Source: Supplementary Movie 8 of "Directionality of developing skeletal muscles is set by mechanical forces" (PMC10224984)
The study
The authors film facial muscle and cartilage forming in living zebrafish embryos, disturb cartilage genetically or with a laser, and apply stretch to cultured muscle cells, to ask what sets the orientation of muscle cells.

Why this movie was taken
It is the basic live recording of one facial muscle, the adductor mandibulae (am), and the neighbouring palatoquadrate (pq) cartilage, in an embryo with no stated perturbation. The embryo comes from an outcross of Tg(actb2:loxp:sstop:loxp-DsRed) with Tg(fli:GFP, tbx1:Cre). Colours are swapped: green is DsRed in the tbx1 lineage (facial muscle cells, but also blood vessels and heart); magenta is fli:GFP, used to follow cartilage-forming cells. Single panel; labels in the first frame mark am muscle and pq cartilage. The anaesthetised embryo, in agarose at 28.5 °C, was filmed by light-sheet microscopy with a 20x objective. The frame interval (3 to 20 min in this study), exact stages and scale of this file are not given in the text available.

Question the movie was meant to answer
How do the shape, position and orientation of the am muscle and its cells change over time relative to the nearby cartilage?

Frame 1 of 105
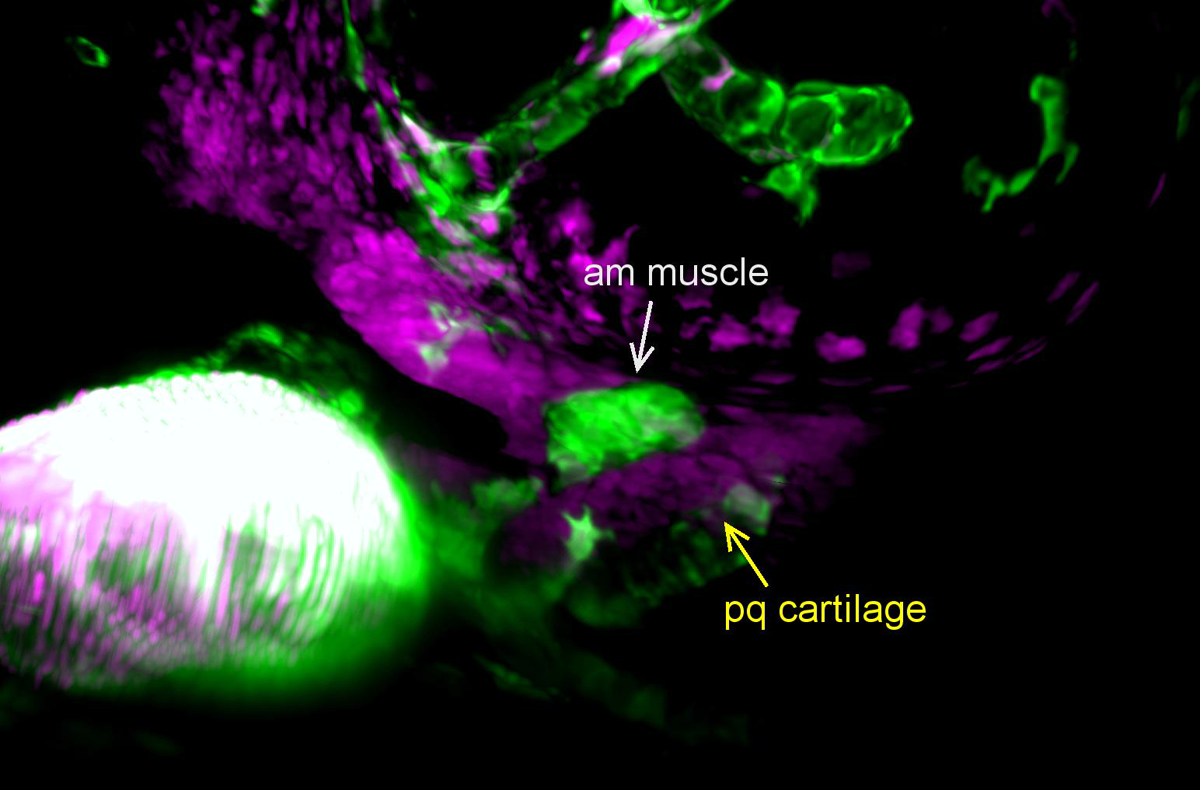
The first pharyngeal arch is assembling part of the jaw-closing apparatus. The adductor mandibulae arises from cranial mesoderm, marked here by tbx1-lineage DsRed, while the palatoquadrate forms from neural crest cells followed with fli:GFP. In other work on zebrafish, this muscle is the first of the jaw muscles to make myosin, at about 53 hours (PMC2270811); its fibres attach through tendon cells to the skeleton and pull the lower jaw shut, so fibre direction sets the direction of force. The palatoquadrate takes shape at 48 to 56 hours mainly because its cells rearrange into stacks, with little cell division (PMC4207671), and this lengthening could strain the adjoining muscle. The recording can show whether muscle shape and orientation change along with the cartilage; without perturbation it cannot show which drives which.

At the start, the muscle is a compact, blunt wedge lying between the eye and the palatoquadrate, with no clearly resolved long parallel fibres, which suggests an early stage of differentiation. The palatoquadrate region is a dim, broad fli:GFP-positive band directly against the muscle, without distinct stacks of chondrocytes, so it is probably still condensing. DsRed also marks head vessels and, most likely, the heart, the large bright body behind the jaw; its stripes probably come from beating during the scan rather than from heart tissue structure.

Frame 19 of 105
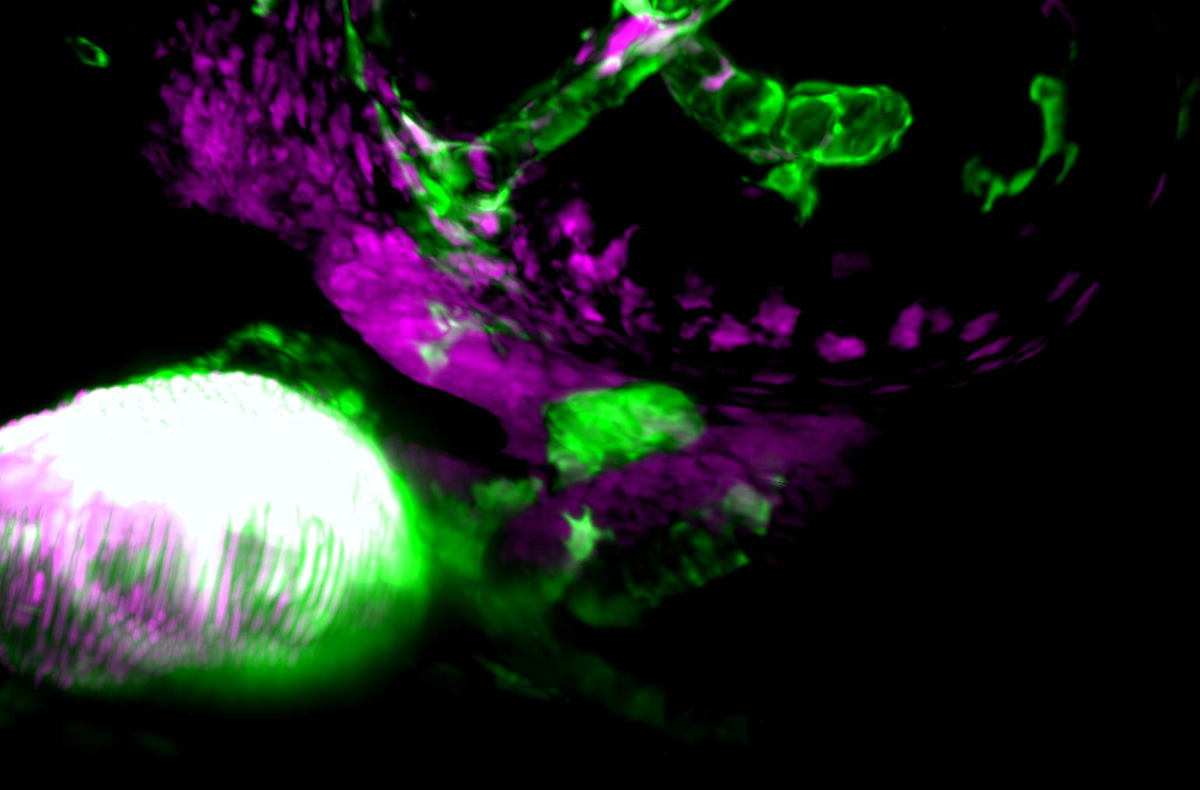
The muscle and cartilage have had no time to change, because the opening image is simply held on screen with its labels. The adductor mandibulae keeps the same blunt wedge shape, long axis and internal texture, and it still lies directly against the fli:GFP-positive palatoquadrate region, which has neither lengthened nor resolved into stacked chondrocytes. Even the branched DsRed-positive cell beside the cartilage and the scattered fli:GFP cells around the eye, whose protrusions would normally shift, are unaltered.

The lack of change is therefore not a pause in muscle or cartilage growth. It gives only a baseline: a short muscle, about twice as long as deep and without clearly resolved parallel fibres, beside an immature palatoquadrate.

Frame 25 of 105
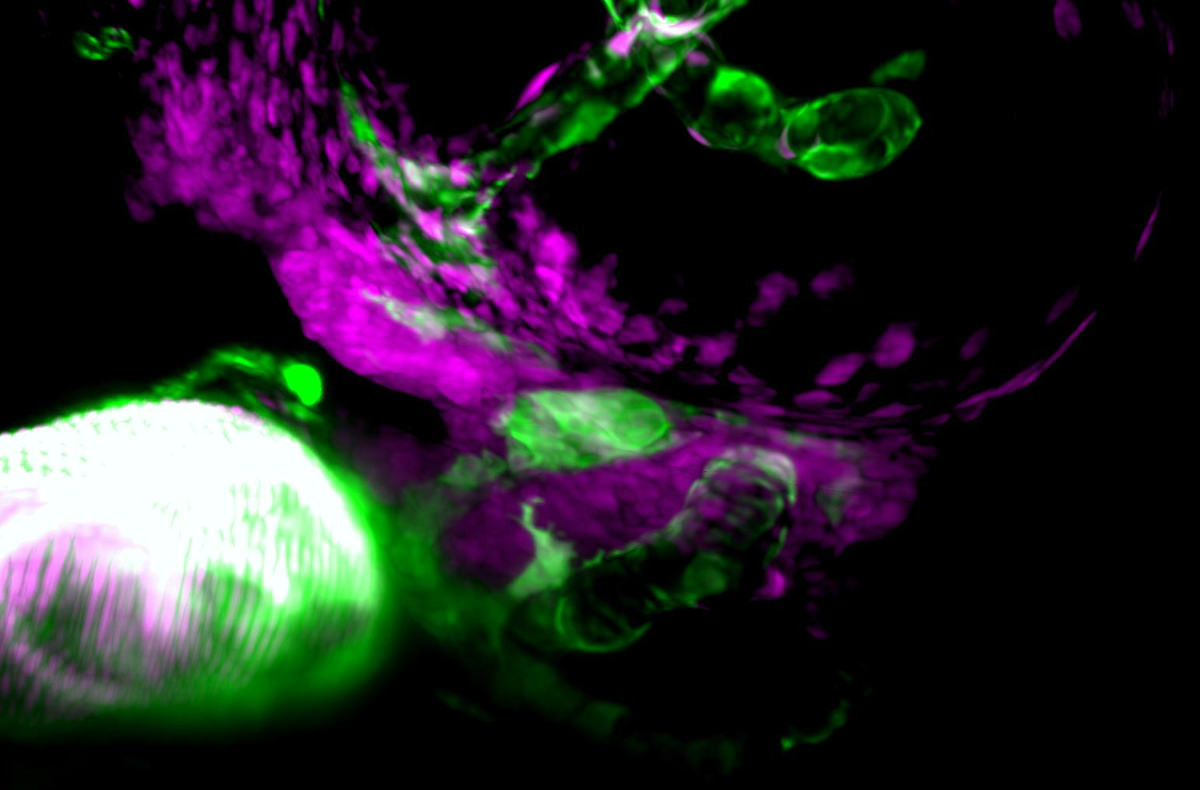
The adductor mandibulae is starting to elongate, gaining about a fifth in length while its depth hardly changes. Its blunt wedge becomes a smoother lens whose outline swings level, its long axis now closer to that of the surrounding tissue. Faint streaks inside the muscle still run obliquely, roughly 35 degrees off the outline's long axis, so its precursors have probably begun to elongate before the muscle as a whole has lined up with them; individual fibres are unresolved. Paler muscle signal reflects more DsRed and fli:GFP overlap, perhaps from crest cells lying over or around it.

The fli:GFP-positive palatoquadrate region appears to reach farther toward the front of the jaw, without visible chondrocyte stacks, but fli:GFP also brightens across the whole head, which may exaggerate this. Both tissues change together, so which leads remains open. Heart, muscle and arch tissue also shift together, which is probably growth or drift of the whole head rather than muscle migration.

Below the cartilage region, a DsRed-outlined tube with a dark interior becomes clearer, probably an arch vessel opening its lumen. Branched DsRed cells remodel their protrusions from frame to frame.

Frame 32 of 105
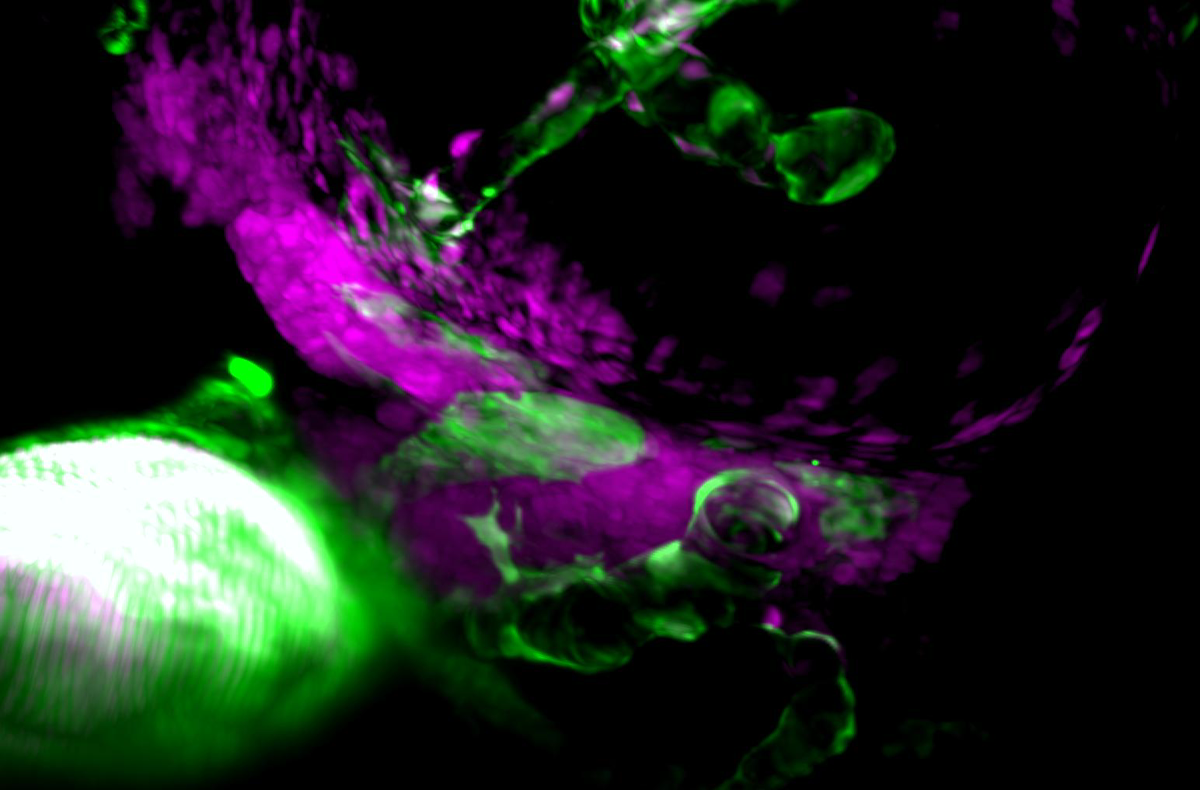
The adductor mandibulae is lengthening mainly at its rear end, by about a third, and its cells are beginning to show a shared direction. The DsRed-positive lens now tapers backward into what was a faint, nearly separate patch behind it, while the front stays rounded; the join fills in gradually. Fine streaks now lie within about 20 degrees of the long axis, so precursors are probably elongating and packing in parallel. Rear cells may be joining the muscle or raising their DsRed, though tissue rotating into view could contribute. Behind the eye, a slender DsRed process appears and grows toward the muscle's rear, perhaps a cell of a neighbouring first-arch muscle.

The fli:GFP-positive palatoquadrate region lengthens over the same interval, at both ends, still without chondrocyte stacks. Simultaneous growth fits cartilage stretching the muscle, but equally fits both following general head growth.

DsRed cells near the front of the jaw become more distinct, perhaps another muscle's precursors. The arch vessel now shows a round lumen, and a thin-walled branch opens below it. Branched DsRed cells appear along the arch behind and are gone within a few frames, as expected of wandering cells, possibly macrophages.

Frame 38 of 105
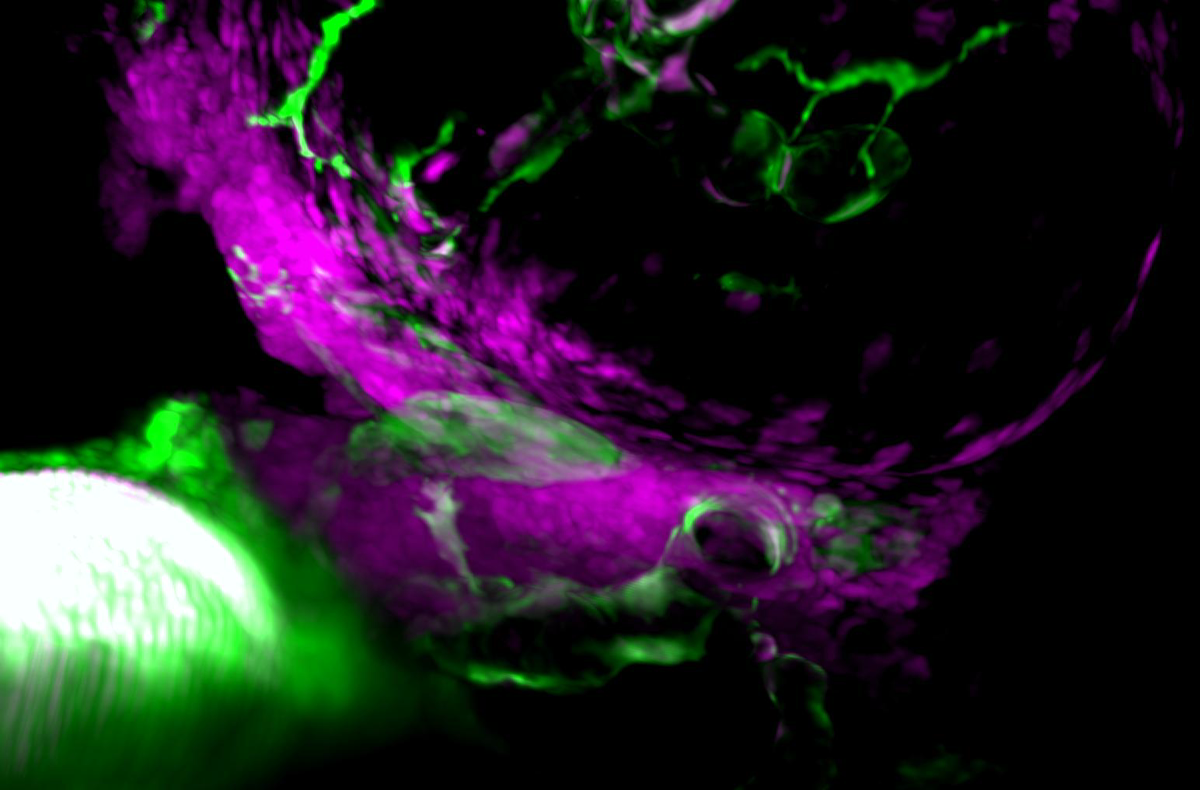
The adductor mandibulae is changing from a blunt lens into a spindle while it keeps lengthening, by roughly an eighth and again at its rear. Its front end, rounded before, now narrows to a tip beside the brighter part of the fli:GFP-positive palatoquadrate region, while the rear remains a faint, broad extension. Its internal streaks and its outline now share nearly the same direction, so muscle shape has come into line with the cells inside it. The long axis slopes slightly more steeply down toward the front, which tilting of the whole head could also produce. Precursors are probably packing between two future attachment sites, which are not marked here. The slender DsRed process from behind the eye now reaches the muscle's rear.

The front palatoquadrate region brightens beside that tip more than the rest of the arch, perhaps as crest cells condense, but chondrocyte stacks are still absent. The heart draws away from the arch, exposing more dim fli:GFP tissue behind the muscle.

Branched DsRed cells crawl over the arch and near the eye, and one bright cell sits briefly on the muscle's front end. Their speed fits macrophages, not muscle precursors. The rounded cells that reshuffle beside the heart may be blood cells or macrophages.

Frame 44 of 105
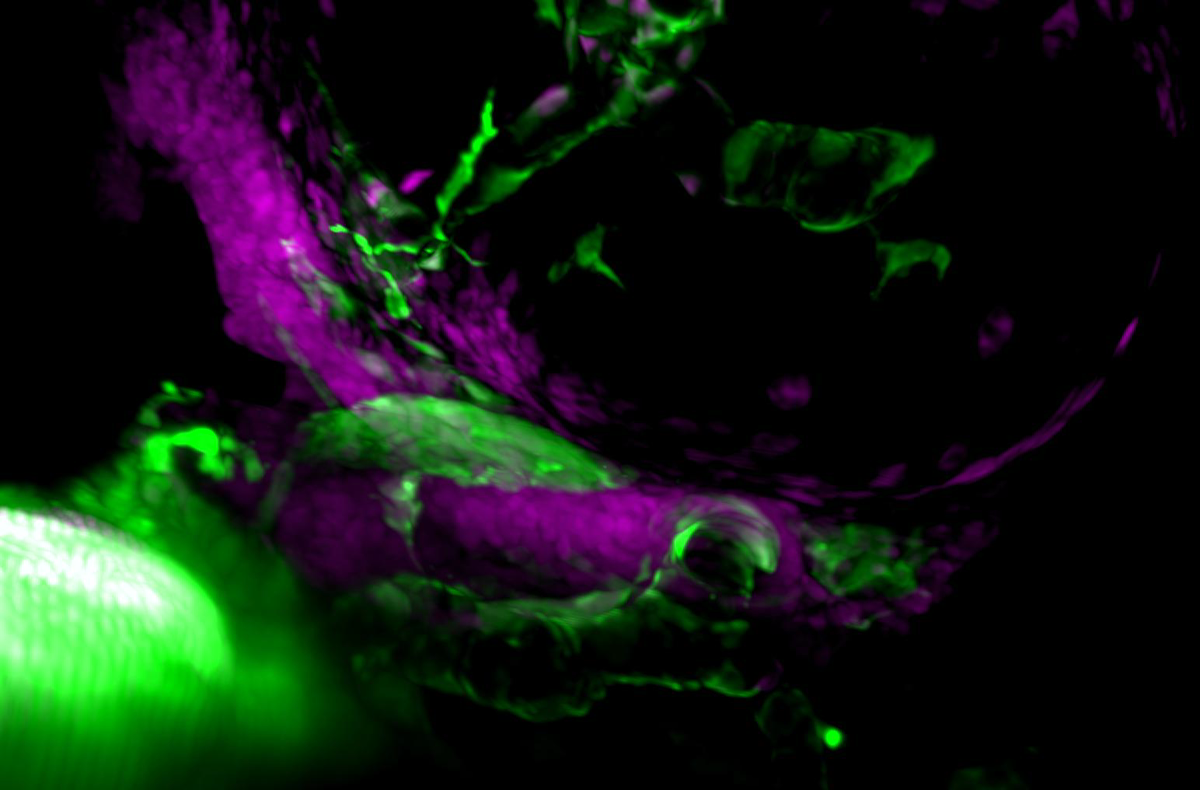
The adductor mandibulae keeps lengthening, by about a tenth and still mostly at its rear. The faint rear patch has merged into a continuous DsRed-positive body that reaches farther back, and its last part is a slender strand that still joins the muscle to deeper DsRed tissue beside the heart. The front tip holds its place beside the palatoquadrate. Fine streaks now follow the long axis along more of the muscle, so precursors are probably elongating and aligning, with rear cells joining or raising their DsRed. Single fibres still cannot be separated.

The fli:GFP-positive palatoquadrate region is becoming a straighter, rod-like band with a sharper edge along the muscle's underside. Within it, a few cells start to look elongated across the rod, the first hint that chondrocytes are flattening and stacking. A dimmer, rounded domain behind it may be a separate condensation. Signal falls across the whole fli:GFP territory, so dimming alone does not show cartilage differentiation. The muscle's long axis runs roughly along the rod, but both change together.

The heart retreats further, and a bright DsRed cell beside it extends a process onto the arch within a few frames, probably a macrophage. The vessel below the cartilage widens its lumen.

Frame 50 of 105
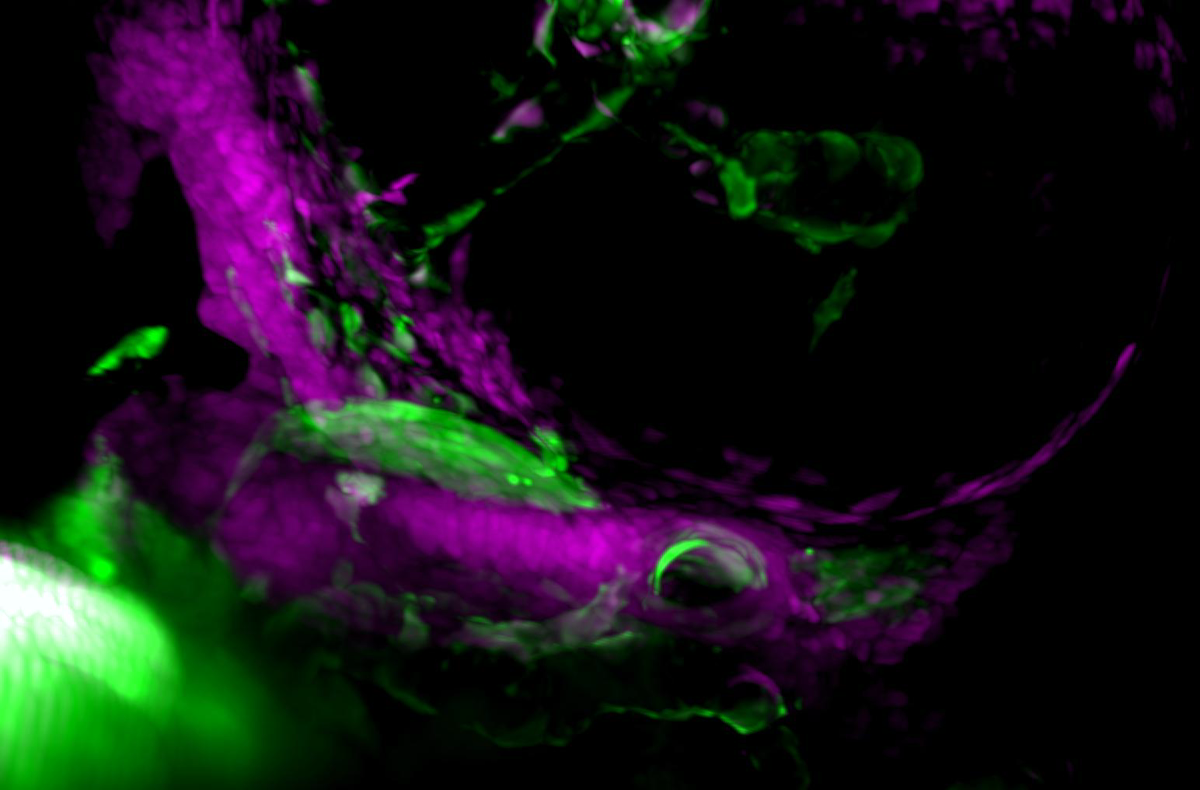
The adductor mandibulae gains just under a tenth in length and is being drawn clear of the tissues behind it. The slender DsRed strand that ties its rear to the deeper DsRed mass stretches thinner as the heart retreats, as would happen if muscle groups were separating from shared arch mesoderm. The slender process from behind the eye parts at about frame 48, leaving a short stub on the muscle's rear corner; it lies where dorsal first-arch muscles form in other work (PMC2270811), but its identity is a guess. Bright streaks run along most of the muscle, so precursors are probably elongated and bundled into early fibres, although fusion cannot be judged. The slightly steeper slope could again be the head tilting.

The fli:GFP-positive palatoquadrate rod now shows clear cross-striping along its straight portion, so cells are flattening and stacking across it, as chondrocytes do elsewhere when they intercalate to lengthen a cartilage (PMC4207671). Muscle streaks thus run along the rod while cartilage cells lie across it; order appears in both together, which leaves cause open.

One probable macrophage rounds up, stretches and becomes lost against the tissue beside the heart, while another keeps changing shape above it.

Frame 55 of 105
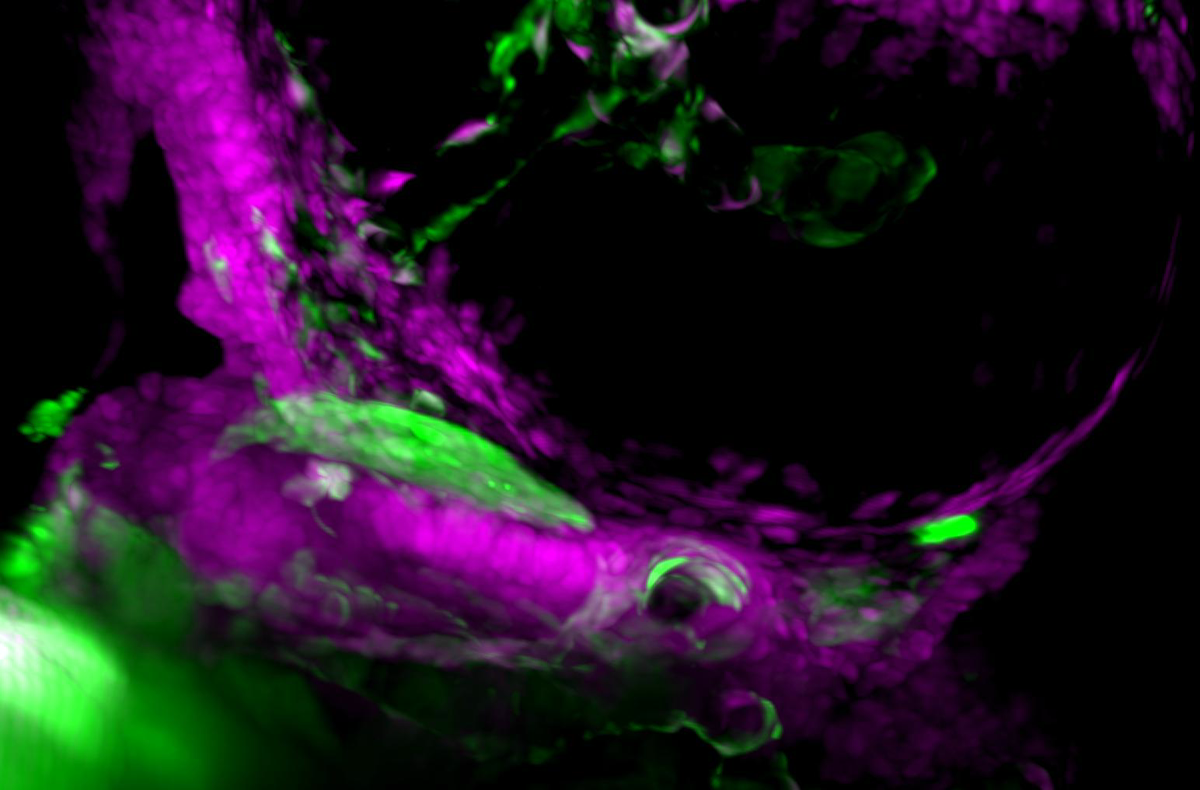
The adductor mandibulae comes free of the deeper DsRed tissue behind it. The stretched strand that had joined them lets go of the deeper mass within a few frames, and its remnant shortens and thickens into a tapered tip continuous with the streaked muscle body. It was probably one or a few elongated cells under tension, though tension itself is not reported here. The muscle is now tapered at both ends and almost a tenth longer. The DsRed mass left behind begins to show its own faint streaks, perhaps a second-arch muscle.

The palatoquadrate's cross-striping becomes clearer and the rod looks thicker, which supports the reading that chondrocytes are stacking and perhaps enlarging. Its brightness alone is not evidence, since fli:GFP rises across the arch. Muscle and rod both tilt more steeply toward the front, and the arch vessel moves the same way, so this is probably the head turning rather than the muscle reorienting against the cartilage.

A bright DsRed cell touches the muscle's front edge and is gone within a few frames, as a patrolling macrophage would be, while the branched cell over the cartilage stays put; it carries fli:GFP as well as DsRed, so it may be a vessel cell. Rounded DsRed cells gather below the rod and stay together from frame to frame, so they are not blood in flow.

